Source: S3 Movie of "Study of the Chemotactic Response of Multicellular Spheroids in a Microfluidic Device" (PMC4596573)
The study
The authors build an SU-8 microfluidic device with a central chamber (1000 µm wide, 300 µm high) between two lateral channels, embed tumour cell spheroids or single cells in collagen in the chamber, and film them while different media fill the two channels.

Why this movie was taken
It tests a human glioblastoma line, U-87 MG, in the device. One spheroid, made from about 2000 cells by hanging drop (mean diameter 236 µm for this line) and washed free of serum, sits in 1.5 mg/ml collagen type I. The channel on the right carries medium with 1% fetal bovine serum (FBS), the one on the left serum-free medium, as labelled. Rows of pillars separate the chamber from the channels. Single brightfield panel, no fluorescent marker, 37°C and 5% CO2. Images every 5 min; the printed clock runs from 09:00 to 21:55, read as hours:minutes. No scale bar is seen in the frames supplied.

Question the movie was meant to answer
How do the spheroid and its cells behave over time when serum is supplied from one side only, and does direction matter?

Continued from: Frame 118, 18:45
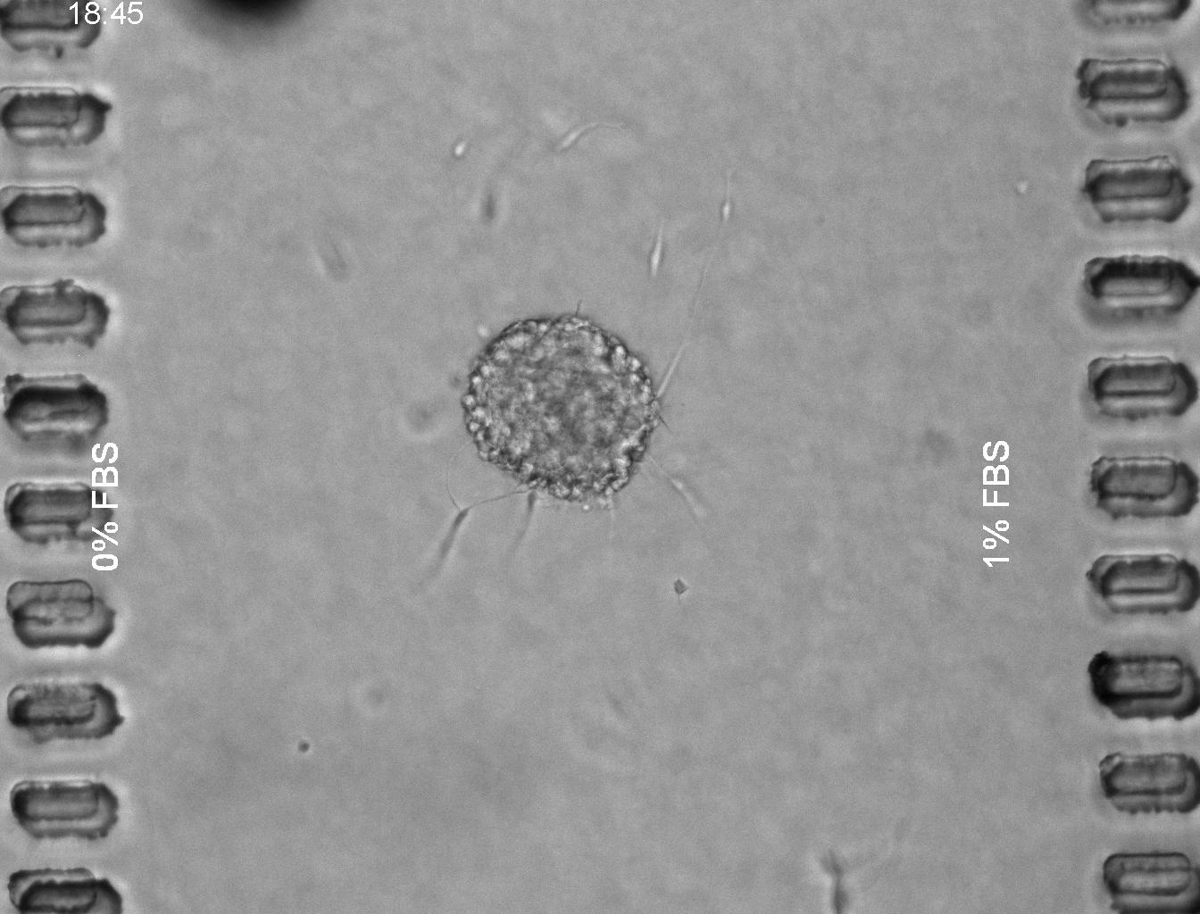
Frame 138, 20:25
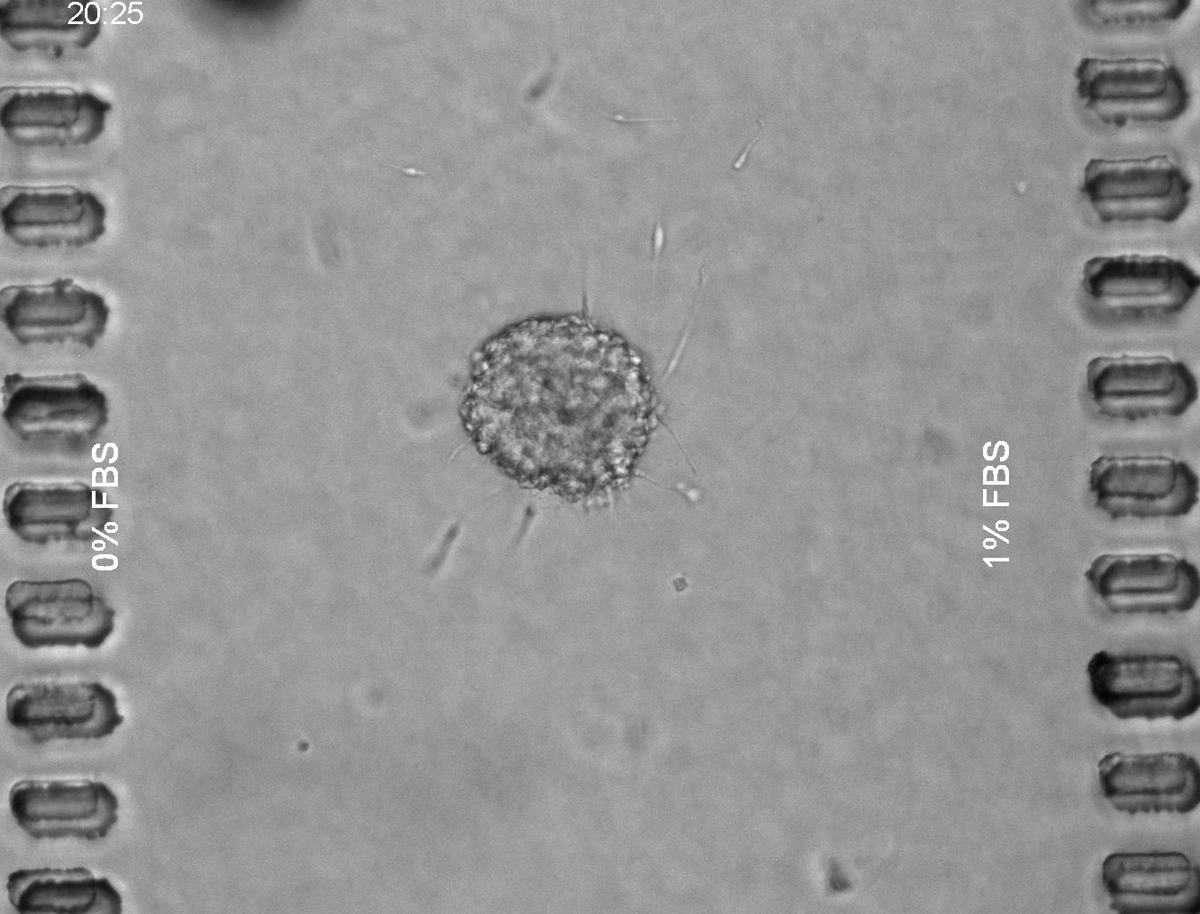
Invasion continues as loosely independent cell trajectories, with direction varying between neighbours. Beyond the upper serum-free rim, an out-of-focus cell moves steadily outward and toward serum, covering about 0.6 of a spheroid diameter. Nearby, a rounded cell sends out a leading process by 19:20 and then migrates toward the serum-free channel, while the curved spindle swings toward serum by 19:20 and slows. Such opposite choices in neighbouring cells argue against a dominant serum gradient and fit individual polarity or local fibre guidance.

At the upper serum-facing rim, the fast cell nearly pauses, then advances again after about 19:50, tilting toward serum. The process below it thickens and its body draws off the rim by 20:25, which shows that it belongs to a separate cell rather than being the fast cell's tail.

Release is continuing: new processes lengthen from the top and serum-facing rims, and the inner lower serum-free cell comes free by about 20:05, probably through rear de-adhesion, while its outer neighbour still trails a thinning tether. Release can also fail: a small cell that had stood off the upper serum-free rim rounds up against it and is no longer seen by 20:25. The lower serum-facing spindle rounds up again without much progress, while the out-of-focus lower cell moves about 40 µm farther along the chamber.

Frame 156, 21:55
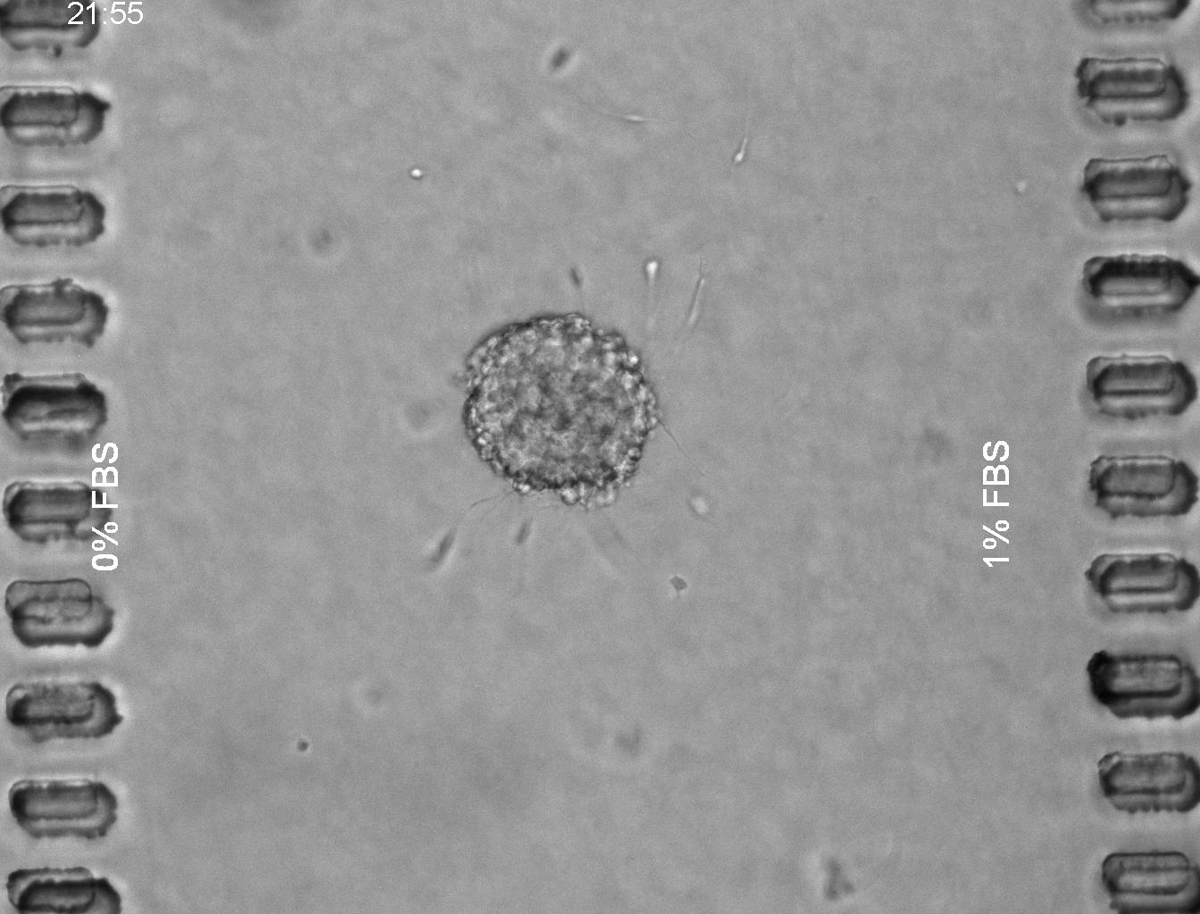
Cell release continues, but most free cells have slowed, and neighbours still choose different directions. At the top rim, the process seen earlier proves to be a true escape: a small body pulls out along it by 20:40, waits beside the rim until about 21:25, then detaches. The slow step is probably breaking the last contacts with neighbours. The serum-facing follower also gets clear, shortening as its rear comes forward.

The first upper spindle instead reverses, moving steadily back toward the spheroid with a process pointing at the rim. The upper serum-free cell sends out a brief process at 20:55, then rounds up. The fast leader barely advances, and the lower serum-facing escapee drifts only slightly outward after its link to the rim disappears. Fine new processes fan from the lower rim and the upper serum-free rim.

By the end, cells have escaped on both sides from a core of nearly unchanged size. Serum may support motility, but these tracks show no consistent steering toward it; separating serum from intrinsic invasiveness needs a serum-free control.

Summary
The spheroid works as a reservoir of adherent U-87 MG cells, from which individual surface cells invade collagen by a cycle of protrusion, anchorage, body advance and rear release. The molecular basis (actin, integrins, actomyosin) comes from other work. At 09:00 the spheroid was compact with a scalloped rim. By 10:45 processes fanned mainly from the lower serum-facing edge, and by 11:20–11:25 two cells were free there and a third, blurred one had probably left the upper serum-free rim. By 13:45 probing had spread to both halves. By 15:25 the leading escapee had turned back and processes radiated in most directions. Release then quickened, first from the upper serum-free rim (15:35–16:30), then from the upper serum-facing rim, where a cell covered over half a spheroid diameter in about 50 minutes after 17:55. By 21:55 about a dozen spheroid-derived bodies lay around a core of nearly unchanged size. Most had slowed, and one was moving back toward the spheroid. Cells left singly, with long pauses, rather than as a spreading sheet.

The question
The movie answers partly. It shows clearly that the spheroid sheds single cells over hours while serum is supplied from one side (10:45, 15:25, 21:55). The first processes were most numerous on the serum-facing side (10:45), and the last frame has slightly more bodies on that half. However, a cell probably left the serum-free side about as early as the first serum-facing ones (11:20–11:25), neighbours choose opposite directions (20:25), and cells reverse (15:25, 21:55), so I see no consistent steering toward serum. Among 13 followed cells, the net shift toward serum averages only about 20 µm, with a median near zero; most of it comes from three upper cells that moved about 75–125 µm that way. With so few cells, several out of focus, a weak bias cannot be excluded. The movie cannot show whether serum causes the motility, because the gradient is invisible and there is no serum-free or two-sided control.

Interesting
Exits cluster toward the top and bottom of the spheroid, and net movement along the chamber is about 2.5 times that across it, with few cells heading straight for either channel (18:45, 21:55). Collagen may have been aligned during filling: in other work, flow during gelation aligns collagen in a microfluidic channel and spheroid cells invade along the fibres [PMC8887745]. Confidence is moderate for the pattern and low for the cause; reflection imaging of the fibres and replicate spheroids would test it.

Two blurred bodies already in the gel at 09:00 were probably stray cells: one near the serum-free channel stays in place until about 13:45, then moves roughly 100 µm along the chamber, and one at the lower edge elongates and branches by 18:45. Cells may therefore polarise without spheroid contact, and again along the chamber. Confidence is low to moderate; a live nuclear or membrane label and z-stacks would test it.

At the upper serum-facing rim a fast cell crosses to the tip of a process that a rim cell had extended earlier and then turns outward (17:15–18:45); the rim cell later leaves along its own line (20:25). The routes may share a fibre tract, or the cells may meet by chance, so this is not clear leader–follower invasion. Confidence is low, from one pair; imaging collagen and comparing paired exits with random rim positions would test it.

